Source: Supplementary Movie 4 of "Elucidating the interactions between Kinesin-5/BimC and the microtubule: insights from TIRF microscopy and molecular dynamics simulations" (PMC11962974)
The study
The authors use single-molecule TIRF microscopy with purified proteins, together with molecular dynamics simulations, to examine how BimC, a kinesin-5 motor from the fungus Aspergillus nidulans, interacts with microtubules at different salt concentrations.

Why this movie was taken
It is one of a set filmed at 0, 50, 75 and 150 mM KCl; this one is at 50 mM. No cells are present. The motor is BimC(Δ1–70)-GFP, lacking the first 70 residues, in motility buffer with 1 mM ATP. Taxol-stabilised HiLyte 647 microtubules, made with a brighter plus end, are fixed to the coverslip. Top: microtubule channel (red), with an arrowhead marking the plus end. Middle: BimC-GFP channel (green). Bottom: overlay. One frame per second, 100 ms exposure, 5 min in total; printed clock in min:sec. Scale bar 5 µm.

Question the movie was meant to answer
How do the GFP-labelled motor molecules behave in relation to the microtubule at this KCl concentration?

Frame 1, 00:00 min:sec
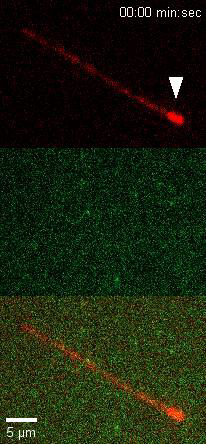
BimC is a kinesin-5, a family whose members typically assemble into bipolar tetramers with a pair of motor domains at each end. In dividing cells, this lets kinesin-5 crosslink antiparallel microtubules and slide them apart to build the spindle. Each motor domain couples ATP hydrolysis to cycles of tubulin binding and release. Some fungal kinesin-5s, such as yeast Cin8, can walk toward either microtubule end, with ionic strength helping to set the direction (PMC8232732). Here a single fixed microtubule, about 30 µm long, serves as the track, so motors can bind, diffuse, walk or detach but have no partner filament to slide. Taxol holds the track's length constant, and the bright plus-end segment makes direction readable. KCl screens the attraction between the motor and tubulin's acidic surface, so 50 mM tests how firmly this truncated BimC holds on and which way it travels.

At time zero the lattice is almost empty. One faint BimC-GFP spot lies against it, about 40% of the way from the minus end, but it is centred roughly 0.4 µm to one side of the lattice axis, so it may be motor stuck to the glass beside the track rather than bound to it. Neither end has accumulated motor. Other weak spots lie well off the track and may be motors in solution, stuck to glass, or noise. One frame cannot show whether any of them is moving.

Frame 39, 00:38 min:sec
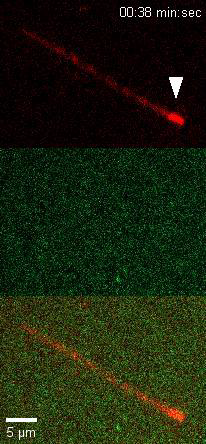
BimC makes only passing contact with the microtubule in these 38 s. Two GFP spots lie on the lattice itself, one about midway along at 00:10 and one about 60% of the way from the minus end at 00:14, and each is essentially a one-second event. A motor that binds and lets go within a second or so would look like this, and such short holds are expected if 50 mM KCl weakens its grip on tubulin. They are too few and too far apart in time to join into a run, so they give no direction.

The faint spot seen at time zero behaves differently. It flickers above and below the noise but keeps the same place beside the lattice, about 40% of the way from the minus end, with the same average brightness throughout. A still signal 0.4 µm off the lattice axis is probably motor stuck to the glass, although a motor held loosely by the track cannot be excluded.

Farther away, a brighter off-track spot also keeps its place, so it is probably motor or debris on the glass. Neither end gathers motor, and the taxol-stabilised track keeps its length.

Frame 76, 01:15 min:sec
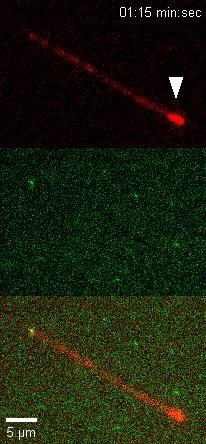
BimC has now landed on the microtubule and held on. A compact GFP spot appears at 01:00 on the lattice 3–4 µm from the minus end, is still there at 01:01, and from 01:02 a spot sits about 1–1.5 µm from the minus end, where it stays through 01:15. The shift is about 2.3 µm toward the minus end in one second. Single kinesin-5s walk far more slowly, so this is probably a release and rebinding or a fast diffusive slip, unless a second motor landed just as the first left. During the 13 s hold the spot moves no more than about 0.4 µm, slightly toward the plus end, so no walking run toward the minus end is seen. The spot may be one tetramer or a few motors. Minus-end gathering is known for yeast Cin8 (PMC8232732), but one visit cannot show whether this site near the minus end is preferred. The plus end carries no motor.

Off the track, one spot lights from about 00:51 and holds its place, and another is visible by 01:09, probably motor on glass. The outermost micrometre of the minus end is fainter than before, but the track's reach changes little once stage drift is allowed for, so subunit loss is not indicated.

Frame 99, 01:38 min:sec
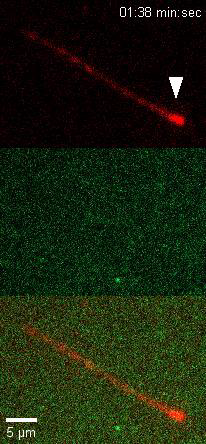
BimC lets go of the microtubule. The GFP spot near the minus end is still bright at 01:16 and gone at 01:17, and it does not return by 01:38. Counting from its appearance on the lattice at 01:00, this contact lasted about 17 s. The motor was held long enough for many ATPase cycles yet was not seen to walk, so it was probably paused, weakly engaged or diffusing over a short range. The loss is complete within one second. Detachment is the simplest explanation, because weak spots elsewhere in the field keep their GFP signal for the whole time so far, though bleaching or a dark state in a motor with few GFPs remains possible.

Afterward no motor is seen on the lattice or at either end. The faint spot beside the lattice, about 40% of the way from the minus end, is still there and still does not move.

The off-track motor beyond the lattice flickers and then nearly doubles in brightness from 01:31, at the same place. A second motor sticking there, or GFPs in an already attached cluster leaving a dark state, would both do this, so a dim spot does not always mean that a motor has left. The microtubule's minus end shows no real shortening.

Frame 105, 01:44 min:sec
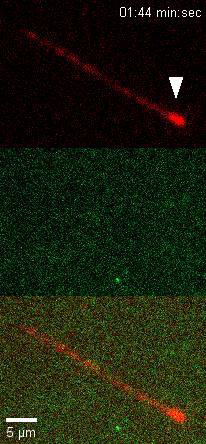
BimC still leaves the track bare: in every second from 01:38 to 01:44, no GFP spot stands above noise on the lattice or at either end. Productive landings therefore remain rare at this motor concentration and 50 mM KCl. With a 100 ms exposure each second, visits much shorter than a second could fall between exposures, and fast-diffusing motors could blur into the background, so an empty lattice does not exclude brief encounters.

The off-track motor or motors, probably stuck to the glass, drop out at 01:39 and return at the same place from 01:40, staying visible through 01:44. Return to one site within a second favours GFP blinking, or a tethered particle briefly leaving the TIRF field, over repeated new landings. If it is blinking, the spot probably carries only a few active GFPs. This makes a one-frame loss poor evidence of detachment, though the motor near the minus end has now been missing for almost half a minute.

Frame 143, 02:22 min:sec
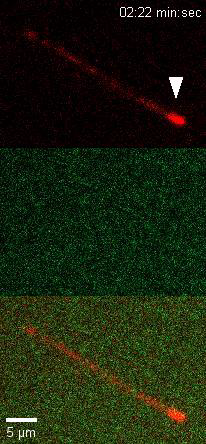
BimC may now be holding on at the very minus end. From about 01:53 a faint GFP signal sits at the tip and persists through 02:22. It is only about a quarter as bright as the motor seen near there at 01:00–01:16, so it rarely stands out in a single second and shows only when many seconds are taken together. A motor with one or two active GFPs, or one riding on a loose tip higher in the TIRF field, would look like this. A weak spot on the glass that happens to lie under the tip is the main alternative. No signal is seen moving along the lattice toward the tip beforehand, so this is no evidence of minus-end-directed walking. The plus end stays bare.

The faint spot beside the lattice, about 40% of the way from the minus end, disappears at about 01:57 after lasting almost two minutes in one place, through release or bleaching.

The off-track motor on the glass does not vanish. It drops to about half its brightness around 02:16 and stays at that level, as expected if part of a small cluster left, bleached or entered a dark state.

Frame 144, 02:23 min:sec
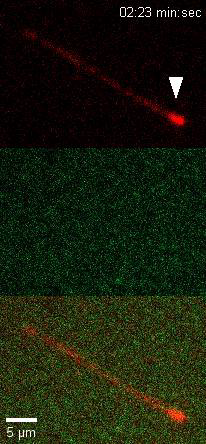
BimC does not visibly change its contact with the microtubule over this second. The faint GFP signal at the minus end is still present at both 02:22 and 02:23, weak but in place, while the rest of the lattice and the bright plus end carry no spot above noise. Two exposures cannot show whether this is a motor held by the tip or one stuck to the glass beneath it, and they give no evidence on direction. A motor that landed and left between the two 100 ms exposures would have been missed.

The weak GFP signal about 6 µm from the track at 02:23 is the motor already stuck to the glass there, still at about half its earlier brightness and close to the noise, so it appears in one second and is barely seen in the next. It is not a new landing. The microtubule itself is unchanged, its slight patchiness being no more than frame-to-frame noise in a dimly labelled lattice.

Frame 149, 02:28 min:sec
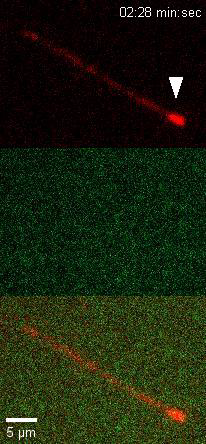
BimC makes no new contact with the lattice in these seconds. The faint GFP signal at the minus end remains on average, though it comes and goes from second to second as so weak a spot must, and it does not move along the track. If it is a motor on the tip, it has now been held there for over half a minute, which would mean that 50 mM KCl does not prevent every long stay. If it lies on the glass, it says nothing about binding to tubulin.

The slight overlap of GFP with the microtubule about 40% of the way from the minus end is no stronger than noise, because the weak spot beside the lattice there went dark at about 01:57 and has not returned. The plus end holds no motor.

Off the track, two fixed sites about 2 µm apart flicker near the noise level: the half-bright motor on the glass and a weaker neighbour. Their alternation can look like movement of one loosely tethered molecule, but both stay at their own places.

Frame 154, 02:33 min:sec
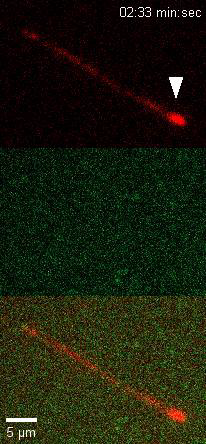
BimC probably still sits at the microtubule's minus end. The slight GFP overlap at 02:33 belongs to the weak signal that has marked this tip since about 01:53, so it is a continuing presence rather than a fresh landing. Its steadiness at one place, with no sign of arrival along the lattice, fits a motor paused or trapped at the last tubulins, or a motor fixed to the glass under the tip. No GFP spot stands clear of noise elsewhere on the lattice or at the plus end, and the signal suspected about 40% of the way from the minus end does not return.

Off the track, about 6 µm from the lattice, the motor on the glass stays visible at about half its earlier brightness, faint at 02:31 and clearer by 02:33. Such changes in one fixed spot are within the noise of so weak a signal and do not require motor to arrive or leave. New landings on the track at 50 mM KCl remain rare.

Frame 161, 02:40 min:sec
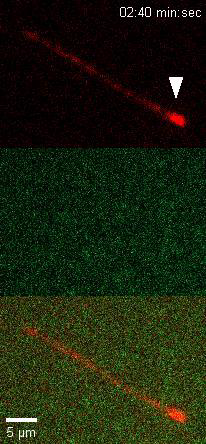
BimC does not settle anywhere new on the microtubule. The weak GFP signal at the minus end continues through 02:40 when the seconds are taken together, now for about 47 s, although it drops into the noise in some of them. If it is track-bound, this is a much longer stay than the 17 s contact near this end earlier, and it would make the minus end the one place where motor is retained. Its low brightness and the possibility of glass attachment keep this tentative. No motor is seen approaching along the lattice, and the plus end stays bare, so direction of travel is unresolved.

Off the track, the half-bright spot about 6 µm from the lattice remains near the limit of detection, weaker at 02:38. Two other faint spots, roughly 7–9 µm away on the opposite side, are hinted at by 02:33, clearest at 02:35, then lost. They lie at sites that lit up earlier in the movie, so they are probably motors fixed to the glass whose GFP blinks, rather than fresh arrivals.

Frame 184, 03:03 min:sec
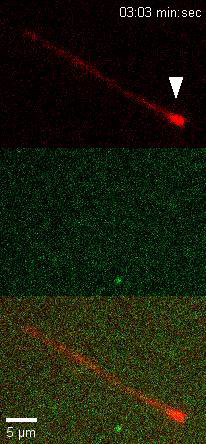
BimC loses its faint hold at the minus end. The weak GFP signal that had marked the tip since about 01:53 is gone from about 02:54 and stays off through 03:03. If it was a motor on the tip, it stayed for about one minute before detaching or going dark. The microtubule's own minus end is still in view, so the loss is not a tip that left the TIRF field. No other spot stands clear of noise on the lattice or at the plus end.

Off the track, the motor on the glass about 6 µm to the side of the lattice doubles in brightness at 02:41 and holds that level through 03:03. The place is the same as before, so GFPs leaving a dark state, or another motor joining a sticky patch, are the likely causes. A motor bound to the glass has no track to walk along, so its stillness says nothing about motility.

GFP here survives minutes of repeated exposure. That makes bleaching a less likely end to the earlier 17 s contact near the minus end, and detachment a more likely one, unless this spot carries more GFPs. Landings at 50 mM KCl remain rare, and direction is still unresolved.

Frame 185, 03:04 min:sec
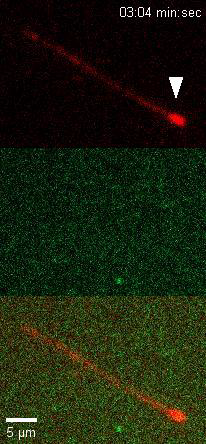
BimC does not visibly change its interaction with the microtubule over this second: no GFP spot stands clear of noise along the lattice, at the bright plus end or at the minus end. This is one more empty sample, consistent with rare or very brief binding at 50 mM KCl, and it says nothing about direction.

The motor or small cluster on the glass, about 6 µm to the side of the track, is still in place, with any shift no larger than the uncertainty in locating so dim a spot. Its persistence shows that a comparably bright motor held on the lattice should have been detectable in this exposure, though a dimmer or fast-diffusing one could still be missed. The microtubule seems to thin at one point in the overlay, but its own channel remains continuous there, so this is noise in a dimly labelled lattice rather than a break.

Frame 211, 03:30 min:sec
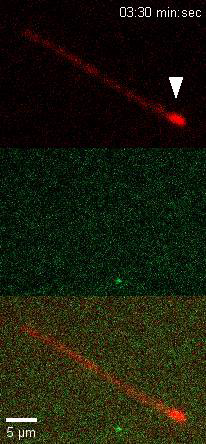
BimC still is not retained by the microtubule: over these 26 s no GFP signal stands clear of noise at either end or as a new spot on the lattice, even when many seconds are taken together. Rare landing or fast release at 50 mM KCl remains the best fit, though visits falling between exposures would be missed, and travel direction stays unresolved.

The motor or small cluster on the glass remains bright through 03:30, nearly 50 s after it brightened. That further weakens bleaching as the explanation for the end of the 17 s contact near the minus end, unless this spot carries more GFPs than that motor did.

On the other side of the track, about 7 µm away, a spot shows in the same place from about 03:13 to 03:19, and a fainter one at 03:21 lies roughly 4 µm from it. Both places have carried GFP signal earlier in the movie, so these are more likely motors fixed to the glass whose GFP blinks than new contacts. Lying away from any track, they could not report walking.

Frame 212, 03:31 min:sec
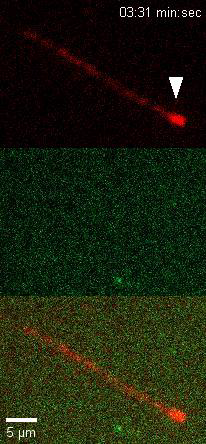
BimC does not visibly change its interaction with the microtubule over this second: no GFP spot stands clear of noise along the lattice, at the bright plus end or at the minus end. This is another empty sample, compatible with rare or very brief binding at 50 mM KCl, and it adds nothing on direction.

The motor or small cluster on the glass stays in place at the same brightness within noise, so none of its GFPs has visibly bleached or gone dark in this second. On the opposite side of the track, about 9 µm away, a very faint GFP signal is hinted at. It lies where a weak spot has been present for most of the movie, so it is probably a motor fixed to the glass with few active GFPs rather than one just arriving.

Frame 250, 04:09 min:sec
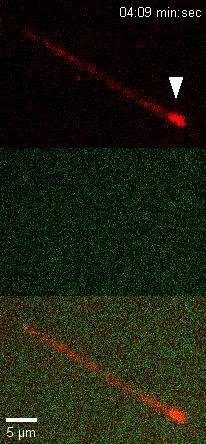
BimC returns to the minus end of the microtubule. From about 04:00 a weak GFP signal reappears at the same tip position as before, and from 04:04 a second spot lies on the lattice about 2 µm inside it, clearest at 04:07 and gone at 04:08. At 04:04 both are visible together, so at least two separate motors are present. The inner one lasts about 4 s without moving along the track, as expected of a motor that binds briefly and lets go. The tip signal continues to 04:09. Recurrence at the last tubulins fits a preference of this motor for the minus end, as known for yeast Cin8 (PMC8232732), but a motor on the glass under the tip, blinking on again, would look the same. No run toward the tip is seen, and the plus end stays bare.

Off the track, the motor or small cluster on the glass fluctuates, lower at 03:37 and bright at 03:50, then drops out at 03:52 after staying bright for about 70 s. Release, bleaching of its last active GFPs or a dark state could explain this; the microtubule stays in view, so focus loss is unlikely.

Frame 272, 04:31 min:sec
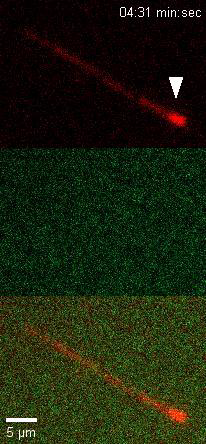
BimC keeps a weak presence at the minus end. The GFP signal that returned at about 04:00 persists through 04:31 at the extreme tip, still far dimmer than the 01:00–01:16 motor. A second half-minute stay at the same place makes a chance noise peak very unlikely. It leaves two readings: a motor held by the last tubulins, or one fixed to the glass beneath the tip that blinks. The rest of the lattice and the plus end carry no spot clear of noise, and the slight overlap at 04:31 about 40% of the way from the minus end is within noise. Nothing is seen travelling to the tip, so direction stays unresolved at 50 mM KCl.

The bright motor on the glass flashes for about 2 s at 04:10 and otherwise stays faint, so a mostly dark cluster, or one that has lost most of its GFPs, is likelier than full release. A very weak spot about 10 µm from the track, steady since the start, is lost at about 04:28. Its GFP therefore lasted over four minutes of exposure, which shows how slowly GFP bleaches here.

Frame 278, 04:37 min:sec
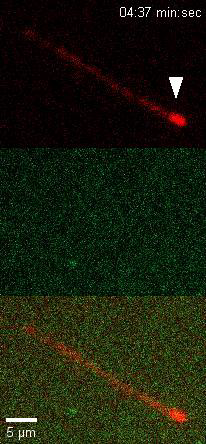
BimC attaches to the glass again while its weak signal at the minus end continues. Between 04:31 and 04:32 a compact GFP spot appears about 8 µm to the side of the track, and it stays in the same place every second through 04:37, dimmer in the middle of that span and brighter again at 04:36. Its abrupt start and fixed position fit a motor or small cluster landing and sticking, although one already attached could be emerging from a GFP dark state. The partial recovery points to blinking or noise rather than stepwise bleaching.

The faint GFP signal at the microtubule's minus end is still present, now for more than 35 s, without moving. Elsewhere on the lattice, weak overlaps come and go without a matching GFP spot, so they are best read as noise, and the plus end is bare. Detectable motor is thus still reaching the surface late in the movie, while the only part of the track that may be retaining any is the minus end. Direction remains unresolved.

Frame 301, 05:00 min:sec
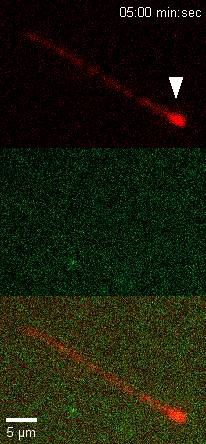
BimC ends the movie off the microtubule. The weak signal at the minus end fades at about 04:39, roughly 40 s after it returned, and neither tip nor lattice holds a lasting spot after that. One further contact, about 3 µm from the plus end at 04:44, lasts a single second. Over five minutes the lattice has therefore given only short holds: about 17 s at 01:00–01:16 and 4 s at 04:04–04:07, both within 4 µm of the minus end, plus a few one-second contacts. The dim signals at the minus tip lasted longer but may lie on the glass. No spot has been seen walking, so direction remains unresolved. Weak binding at 50 mM KCl or little active motor could each explain so few landings.

The motor or small cluster on the glass, about 8 µm from the track, stays at its site: clear at 04:41, nearly undetected at 04:44–04:45, bright at 04:48, then somewhat dimmer but visible through 05:00. Recovery in place favours blinking over release. The weaker signal about 8 µm from it comes from the site where the earlier bright cluster sat, now faintly lit again.

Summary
Kinesin-5 motors couple ATP hydrolysis to cycles of tubulin binding and release, and salt screens their attraction to tubulin's acidic surface. Here, single BimC(Δ1–70)-GFP motors or small clusters meet one fixed, polarity-marked microtubule at 50 mM KCl, with no partner filament to slide. Landings were rare. The clearest began at 01:00, 3–4 µm from the minus end; one second after 01:01 the spot lay about 2.3 µm closer to that end, held there, and was gone at 01:17. A second lasted from 04:04 to 04:07, about 2 µm from the minus end, and one-second contacts appeared at 00:10, 00:14 and 04:44. A much dimmer signal marked the extreme minus end from about 01:53 to 02:54 and again from about 04:00 to 04:39. The plus end gathered no motor. A faint spot about 40% of the way from the minus end lay 0.4 µm beside the lattice until about 01:57 and was probably on the glass. The brightest glass site, about 6 µm from the track, stayed lit from 00:00 to 03:51 while its brightness stepped up and down. The taxol-stabilised track showed no convincing net shortening.

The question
The movie answers this largely. At 50 mM KCl, BimC hardly binds this microtubule, and the authors describe it as unable to land. The frames support that as a strong tendency but not an absolute, given the 17 s and 4 s holds. In the companion movie at 0 mM KCl, motors bind throughout, run toward the minus end at up to about 0.35 µm/s and gather there; at 75 and 150 mM no comparably bright spot appears on the track. Loss of binding with salt is therefore the best reading, provided motor concentration was similar. At 50 mM the movie shows no walking run, so direction is not resolved: the 2.3 µm shift in one second is several times faster than the 0 mM runs and could be rebinding, a diffusive slip or a second motor. One microtubule and 100 ms samples each second would miss very brief visits.

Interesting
First, both holds longer than a second on the lattice lay within 4 µm of the minus end, and the faint lasting signal sat at that tip. Motors gather at the same end in the 0 mM movie and, for yeast Cin8, in other work (PMC8232732), so the minus end may keep some affinity when the lattice has lost it. I am sure the tip signal is real, unsure that it is on the microtubule, since a weak spot on the glass beneath the tip would look the same. Many microtubules, and shifting the tip with flow, would tell.

Second, the motor held near the minus end for about 15 s without walking, moving no more than about 0.4 µm. It may have been paused, weakly engaged or partly stuck. Faster imaging, and comparison with AMPPNP, would separate these.

Third, GFP lasted minutes on the glass, and some weak spots stayed steady for over four minutes. Bleaching is therefore an unlikely end to the 17 s hold, which is probably a true detachment. Steps in the brightest glass site may be blinking or motors joining and leaving; stepwise bleaching and motor washout would help decide. Whether removing residues 1–70 contributes to the weak binding is a guess that full-length motor at matched salt would test.

